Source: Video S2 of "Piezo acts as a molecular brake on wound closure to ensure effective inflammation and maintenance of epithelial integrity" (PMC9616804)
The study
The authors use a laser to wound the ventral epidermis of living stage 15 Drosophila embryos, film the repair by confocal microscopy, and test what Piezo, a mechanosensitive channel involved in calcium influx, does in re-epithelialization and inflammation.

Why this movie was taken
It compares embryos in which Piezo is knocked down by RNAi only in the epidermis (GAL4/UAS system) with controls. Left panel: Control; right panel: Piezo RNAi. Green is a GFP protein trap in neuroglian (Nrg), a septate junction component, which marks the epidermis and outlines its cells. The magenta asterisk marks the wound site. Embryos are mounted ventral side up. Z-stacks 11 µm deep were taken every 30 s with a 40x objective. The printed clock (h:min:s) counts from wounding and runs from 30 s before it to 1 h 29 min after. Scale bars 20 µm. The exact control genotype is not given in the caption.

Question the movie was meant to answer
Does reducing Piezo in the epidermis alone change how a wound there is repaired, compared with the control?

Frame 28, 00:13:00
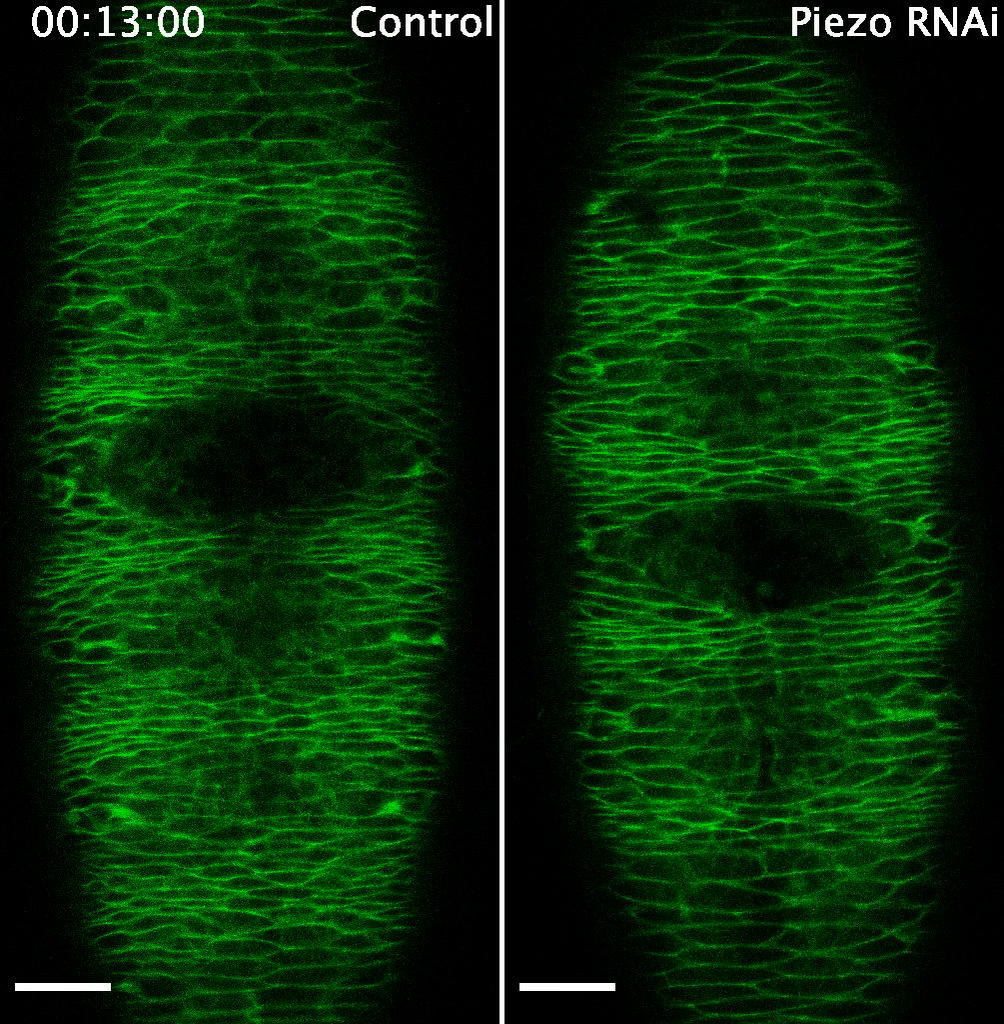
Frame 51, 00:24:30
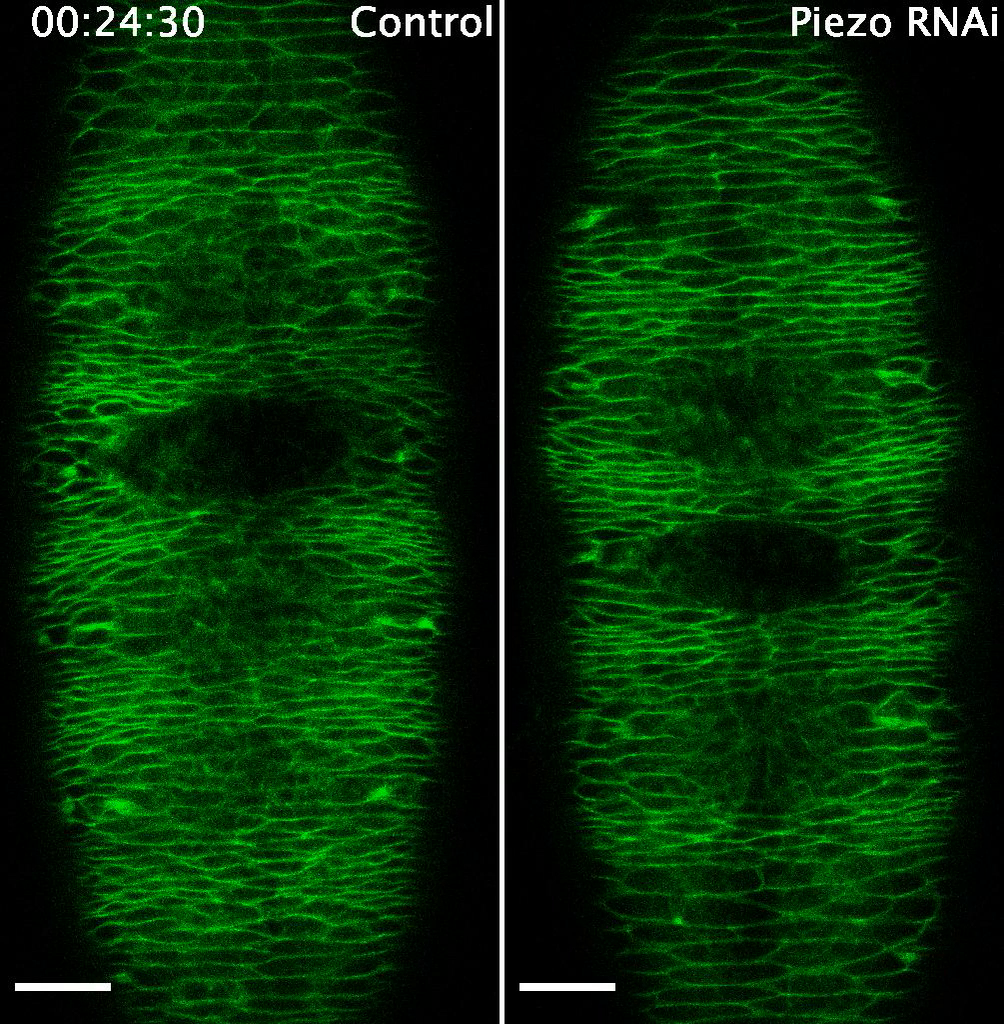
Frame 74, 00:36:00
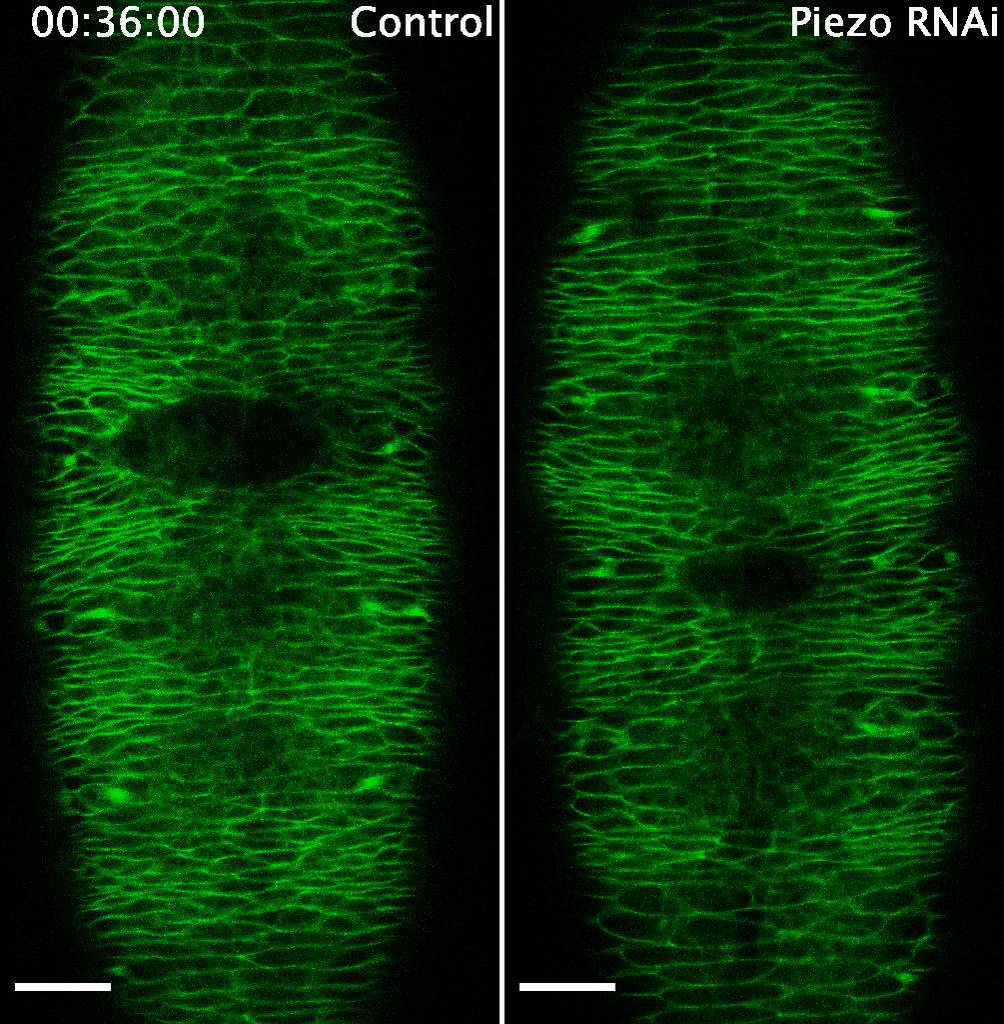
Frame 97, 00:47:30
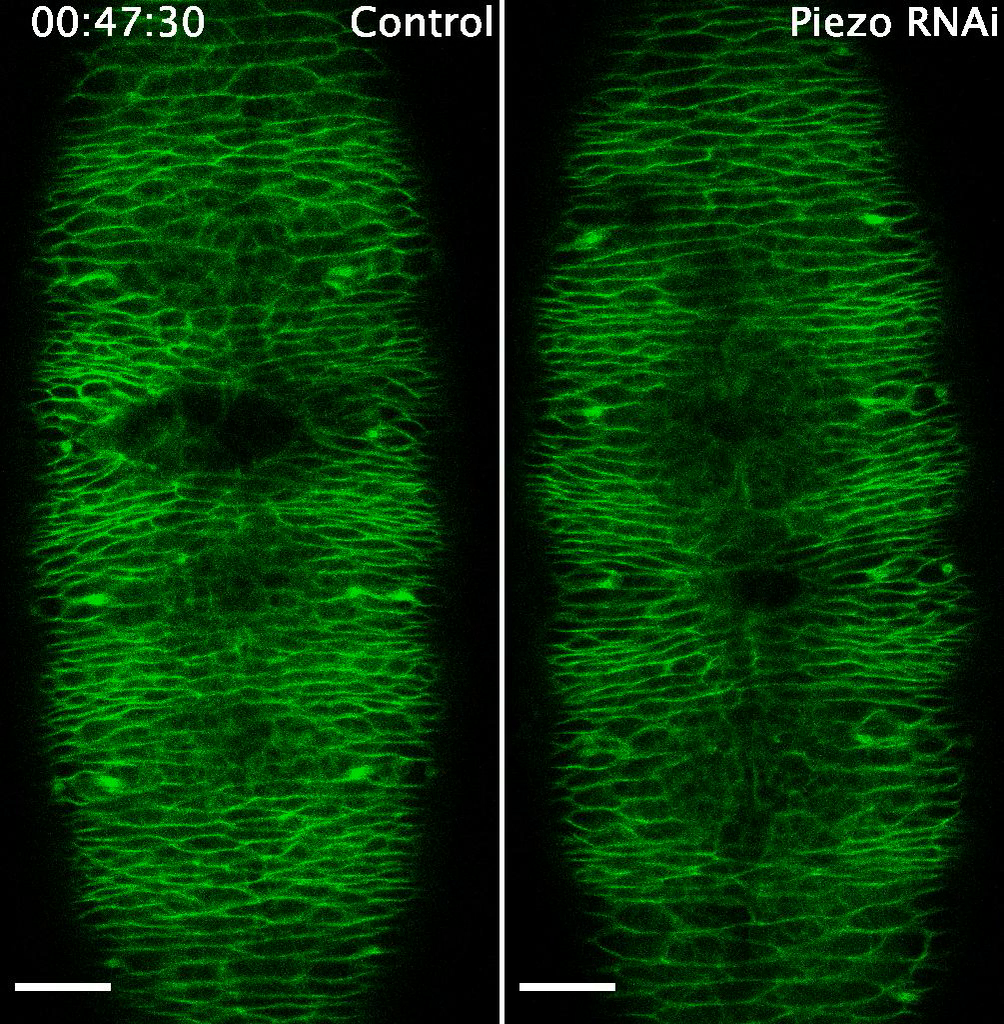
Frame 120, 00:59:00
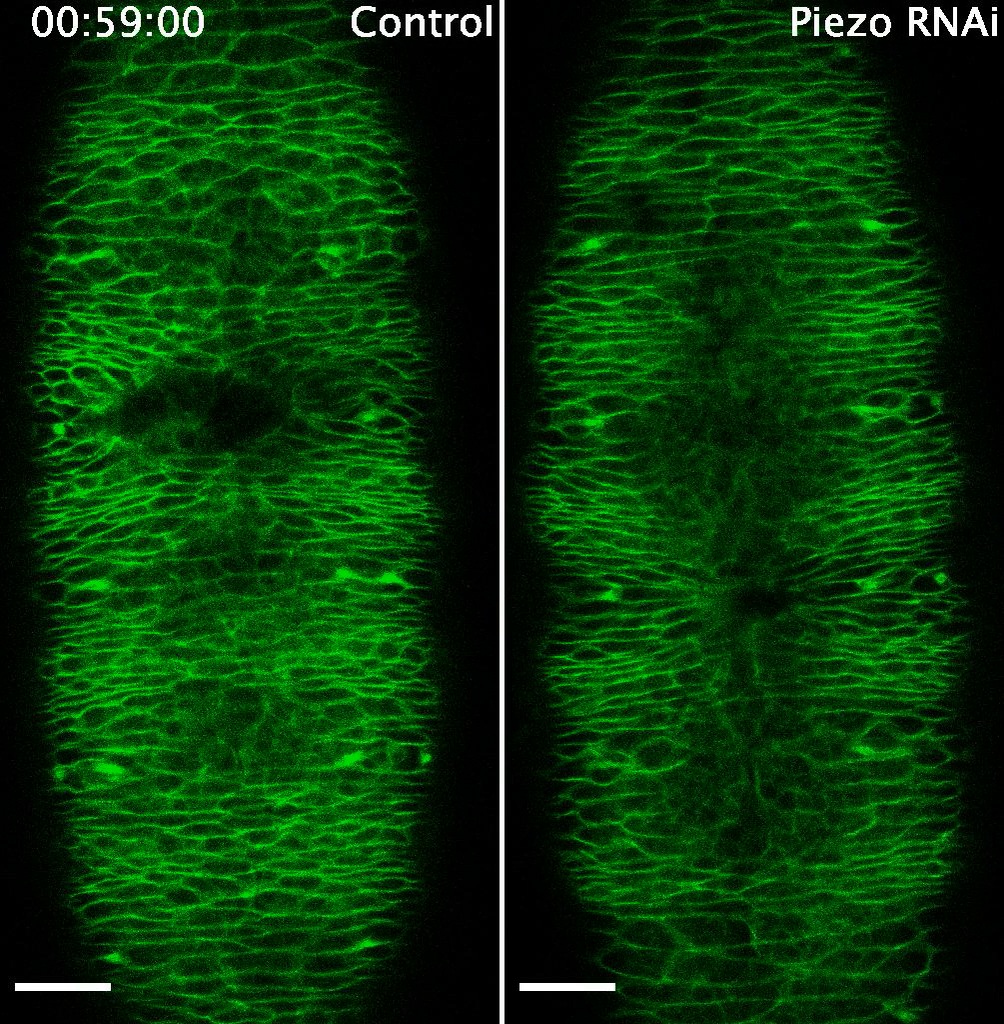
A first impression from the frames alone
The control's slow phase is one-sided: one lateral end stays pinned while the other advances. Seen: from about 19:30 to 58-59 min the lateral end of the control gap beside the mesh-filled half barely moves, by about 1-2 µm by eye. The opposite end advances by roughly 12 µm over the same period. The notes describe the control's lag as slow margins in general, but much of it looks like one corner failing to zip. Inference: the corner could be held by dying cells, packed macrophages, a weak local actin cable, or flank cells too damaged to migrate. If so, part of the apparent Piezo effect in this pair could come from a local obstacle rather than a slower repair programme. Alternatively, Piezo in the edge cells might sustain such pinning.

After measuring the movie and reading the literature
Stuck wound corner is mostly embryo drift
One end of this control wound looks stuck while the other advances, but the embryo is sliding or rolling toward the 'stuck' side, and once that motion is removed both ends advance, with a smaller left lag that remains unexplained.

In the control of Video S2 the left, mesh-filled corner moves 1.5 µm in the image between 19.5 and 59 min while the right corner moves 14.6 µm, and an automatic contour gives the same still left limit. What the first reader saw is in the pixels.

The reader named the test: drift-corrected tracking. Full correction needs z-stacks and all recorded wounds, which these movies do not give. In the image plane, wound-free epidermis posterior to the wound slides left by 14 px on the left flank, 26 px at the midline and 30 px on the right. A corner that stays put while tissue slides away is advancing. Net of background the left corner advances 4.4-6.9 µm and the right 8.3-9.2 µm, or 2.3-4.8 µm on the left with the automatic limit. So in this one wound most of the near-total pinning is drift or roll, probably helped by a left arm that began about 7 µm longer.

Several results go the other way. The left flank landmark shows no net advance (0.2 against 2.9 µm on the right). In the second control, Video S1, the right end lags, and correction barely helps (right 3.1-4.8, left 9.0-11.7 µm), so drift explains the asymmetry in 1 of 2 controls. Piezo-/- is uneven with almost no drift (9.8 and 14.1 µm). Some inequality between ends is therefore real; its cause is untested.

The proposed causes fare poorly where testable. Video S4 is the same two embryos as S1 (correlation about 0.99) with macrophages labelled: the left third of that control wound is 80-95% covered, yet that end advances more (1 wound). The RNAi wound is also mesh-filled on the left and closes evenly (9.0 and 8.4 µm). Actin, myosin and dead cells are not labelled here.

Nor does one stuck corner account for the Piezo difference in this pair: over frames 41-81 even the faster control corner gains about 5.0-5.6 µm net against 7.9-10.2 µm for the RNAi corners. With two controls lagging on opposite sides, one uneven mutant and one even RNAi wound, no Piezo-dependent pinning can be claimed.

The paper measures area, ellipticity, intercalation and myosin, not left versus right corners, and describes no roll correction. Its RNAi effect rests on 5-7 embryos per group (Fig 1F-J). The nearest outside paper opened, PMC3994776, contrasts D-V with A-P wound cells but not left with right in the passages read. What remains is a small, unexplained asymmetry in a few wounds.

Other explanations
1) Packed macrophages pin the corner (~10%): came out against in 1 of 1 testable wound. S4 labels macrophages in the S1 control embryo; the left third is 80-95% covered from 19.5 to 59 min and the right 23-70%, yet the left end advances more (9.0-11.7 vs 3.1-4.8 µm). S2 itself has no macrophage label.
2) Dying or damaged cells forming the mesh hold the corner (~15%): in 2 of 2 other wounds judged by eye with more mesh on the left (S1 control, RNAi), the left end is not slower (S1 9.0-11.7 vs 3.1-4.8; RNAi 9.0-10.2 vs 8.4-7.9 µm). No death marker; not excluded for the S2 residual.
3) Weak cable or poor tissue recruitment on the left flank (~25% for the residual): supported only by the flank landmark (0.2 vs 2.9 µm). No actin or myosin here; untested.
4) Piezo sustains pinning: untestable with 2 controls lagging on opposite sides, 1 Piezo-/- uneven, 1 RNAi even.
5) A single stuck corner explains the Piezo gap in this pair: against. Over frames 41-81 even the faster control corner advances ~5.0-5.6 µm net (35 px raw; 8-11 px midline and right background), below the RNAi corners (7.9-10.2 µm).
6) Focus/projection: the right flank is dim early and sharpens later, which may exaggerate right advance; not separable.

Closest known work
PMC9616804 (source, opened): same wounds; area, ellipticity, D-V/A-P intercalation and myosin heterogeneity, close in kind to uneven edge advance; no left-right corner tracking or roll correction. PMC3994776 (opened at matched passages only): nearest outside paper; in Drosophila embryo ventral laser wounds D-V front-row cells lengthen 1-2 µm or 30% while A-P cells intercalate, so lateral and A-P margins behave differently; those passages do not treat left-right inequality. What is left as new: only a modest left-right inequality in a few wounds, unexplained. Searches in checks gave no title or opening reporting a one-sided stalled corner; other hits were not opened, so absence in print is weakly tested.

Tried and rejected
Automatic threshold contour: usable for the left limit only; included dim cells on the right and crashed on Video S1. Silhouette edges: agree on leftward shift but blurred by the dim limb. Kymograph between flank landmarks: qualitative. Video S4 as an extra pair: rejected, same embryos as S1. Corners were not measured separately in the S4 copy. RNAi and Piezo-/- were measured over frames 41-81 (nearly closed later), controls over 41-120, so totals are not directly comparable across genotypes. Background came from posterior rows for both controls and from anterior rows for RNAi and Piezo-/-. Long A-P margins were not tracked separately.

